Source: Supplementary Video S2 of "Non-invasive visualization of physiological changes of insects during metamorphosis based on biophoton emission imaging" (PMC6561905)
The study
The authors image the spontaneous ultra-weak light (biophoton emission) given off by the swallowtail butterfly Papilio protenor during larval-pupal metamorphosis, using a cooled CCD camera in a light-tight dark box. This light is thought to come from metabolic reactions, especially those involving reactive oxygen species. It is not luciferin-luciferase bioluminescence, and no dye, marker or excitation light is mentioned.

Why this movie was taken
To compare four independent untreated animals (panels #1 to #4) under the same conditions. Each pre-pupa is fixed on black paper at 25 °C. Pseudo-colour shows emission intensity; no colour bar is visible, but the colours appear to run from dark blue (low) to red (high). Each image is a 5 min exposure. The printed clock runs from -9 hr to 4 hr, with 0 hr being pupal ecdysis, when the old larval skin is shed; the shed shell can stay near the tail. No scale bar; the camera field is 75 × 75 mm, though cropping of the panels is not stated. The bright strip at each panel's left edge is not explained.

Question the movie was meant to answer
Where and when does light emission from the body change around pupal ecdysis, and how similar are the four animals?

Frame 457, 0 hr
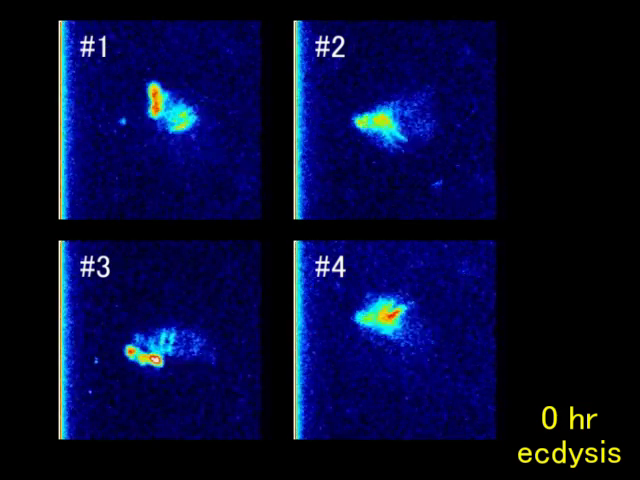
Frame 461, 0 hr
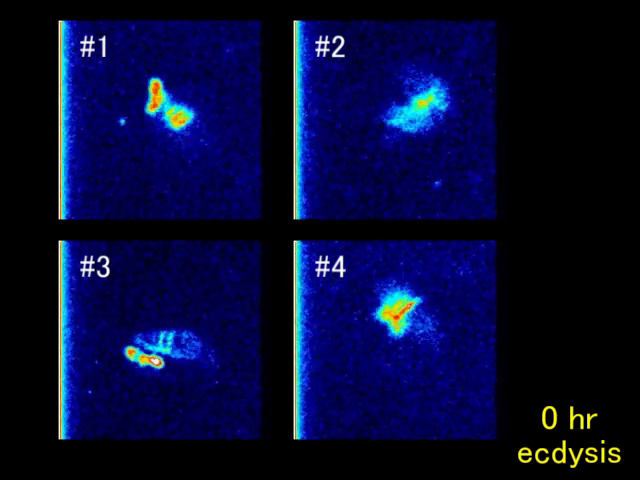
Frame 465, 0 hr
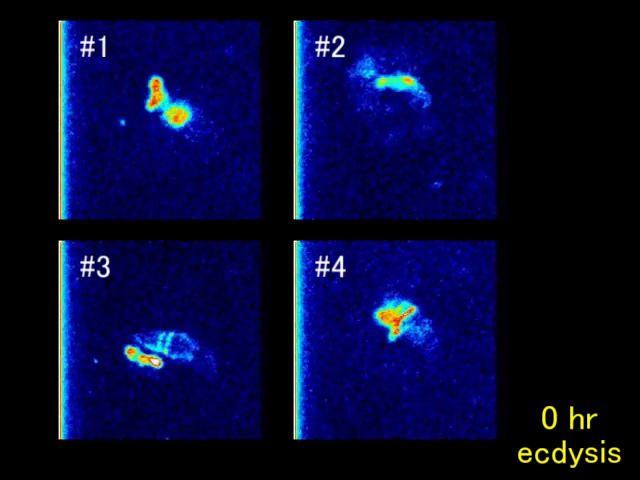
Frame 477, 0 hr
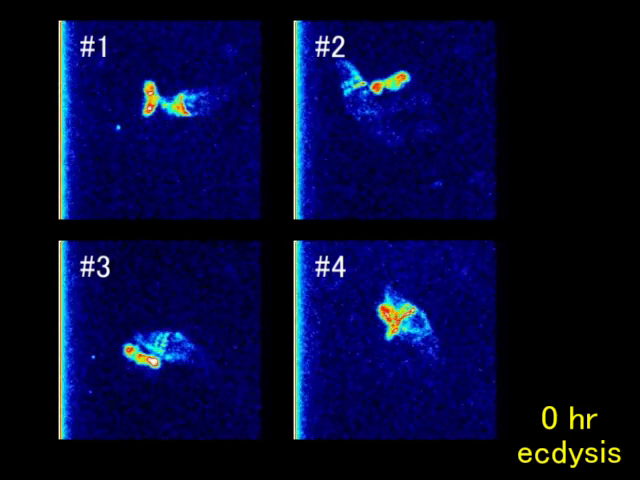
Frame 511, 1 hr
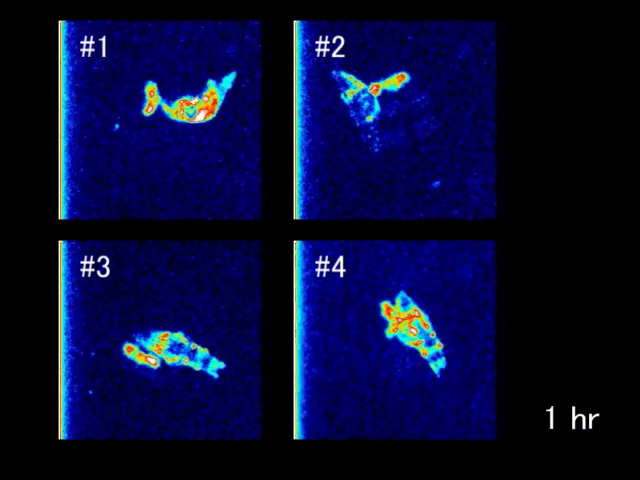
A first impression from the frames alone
The forebody stays dim for much of an hour after ecdysis, then lights up rapidly. Seen: #3 already looks like a settled pupa at frame 461, yet its forebody is nearly dark until after frame 494 and strong by frame 511. #2's forebody is almost dark at frame 494, a row of faint spots at 513 and bright along its length by 532. Known: the skin normally splits at the front, so the thorax is exposed to air early. Inference: if so, air exposure alone does not start this burst; a delayed switch such as hormone-driven enzyme activation or substrate delivery is more likely. The steep rise after a lag is more informative about control than the peak alone.

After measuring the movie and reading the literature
New pupa's head end lights up late
After a swallowtail caterpillar sheds its skin to become a pupa, its head end stays dim for roughly three quarters of an hour and then brightens steeply in 4 of 4 animals, which the paper itself already reports and plots.

What controls the late burst of light is untested here: no hormone, ligature, peeling or inhibitor experiment exists in this paper's movies. What can be seen is the timing.

When the caterpillar sheds its last larval skin, the front of the new pupa goes nearly dark while the cast skin and abdomen keep glowing. The first reader saw the front stay dim and then light up, and the pixels agree in 4 of 4 animals. Summed over a band wide enough to catch smeared light, the forebody is low for about 40-50 min and then climbs many-fold, with half-rise at 62, 79, 63 and 65 min for #1 to #4. The strip around it holds almost no stray light in the dim period, so blur is not the cause. Dated from each animal's own cast skin, half-rise comes at about 57, 59, 58 and 50 min. That agreement hinges on #2, which both moulted and lit up late; among the other three, alignment makes the spread worse.

Two parts of the account need correcting. #3 is not plainly settled at frame 461: its forebody still looks fuzzy and differs between images. And the burst is not confined to the front. The rest of the pupa brightens in the same period, as the paper's Fig. 1b shows for one animal. The front looks switched on mainly because it starts from near zero.

The interpretation holds in part. Outer air contact alone looks insufficient, because exposed forebody stays dim in 4 of 4, though the moment of splitting is not visible. The first reader's own refuting condition, a rise that tracks the end of movement, was tested by comparing successive images with a simulated still forebody of equal brightness. No stop in movement just before the rise was found, but the test is weak on dim images and cannot see steady wriggling. A tail-to-head order appears in only 2 of 4. Oxidative hardening of new cuticle fits the timing and pattern; hormone control is plausible and untested.

The finding is not new. The paper describes a 'darkened period of the anterior part lasting for 45 min' followed by a drastic increase, calls the anterior depression particularly interesting, and suggests bursicon-triggered tanning. It plots this in Fig. 1b, shows it in Fig. 2d,e, and gives whole-body curves for all four animals in Fig. S1. Only the forebody timing in #2-#4 is added. Searches showed no other insect biophoton imaging.

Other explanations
1. Air contact alone starts the burst. FOR: cast skin is bright at once. AGAINST: forebody stays low for about 40-50 min in 4 of 4, so outer air contact alone looks insufficient. CAVEAT: the instant of thoracic splitting is not visible and was not tested by peeling. Probability 0.07.
2. Motion blur hides a constant signal. AGAINST: widened-band sums rise many-fold in 4 of 4; the surrounding strip is near background. Probability 0.03.
3. The rise follows the end of movement or body expansion. FOR: by eye, outlines of #1-#3 look fuzzy until about when the rise begins. TESTED: consecutive-image similarity against a simulated still forebody of equal brightness. In the dim period similarity is within or above the still range at nearly all times (#1 5-50 min, #2 10-65, #3 15-45, #4 10-45). It drops below during the rise itself, where changing pattern could do the same. So no stop in movement just before the rise was found. The test catches a later posture change in #1 (0.90 against 0.99 at 85 min), but is weak on dim images and blind to wriggling that repeats alike in each exposure. Probability 0.13.
4. Optical change lets more light out. FOR: the paper admits transmittance might matter. AGAINST: whole-body count about doubles, then falls within 2 h. Probability 0.05.
5. Travelling tail-to-head trigger. Median half-rise is ordered in #1 (54->73 min) and #2 (52->82 min), not in #3 (81, 58, 75, 68, 64) or #4 (52, 64, 71, 67, 67): 2 of 4. Probability 0.07.

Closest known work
PMC6561905 (source, opened): same observation, same animals, same bursicon/tanning suggestion. Left as new: forebody timing in #2-#4 and its alignment to each moult, a minor addition that rests on #2.
PMC7029472 (opened, passages only): in Drosophila, the bursicon receptor is needed in ventral nerve cord neurons for rapid tanning after adult emergence. Same idea of hormonally gated cuticle change; different species and stage, no light emission in the passages read.
PMC2942807, PMC5132263, PMC7504153 (search abstracts only, not opened): bursicon and hardening in Drosophila, bursicon in honeybee tanning, quinone chemistry of sclerotization.
Three searches for insect biophotons or cuticle light emission showed no insect imaging paper other than the source.

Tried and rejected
Motion blur as whole cause: rejected. Palette error: rejected. Tail-to-head wave: 2 of 4 only. Forebody-only switch: rejected, the rest of the pupa rises too. End of movement as trigger: raw correlation inconclusive; brightness-matched still-object test found no stop before the rise but is weak. Alignment to own moult: tighter for four animals, looser for three when #2 is left out. The 'mid' band in a check includes cast skin in some animals and was not used for abdomen timing.

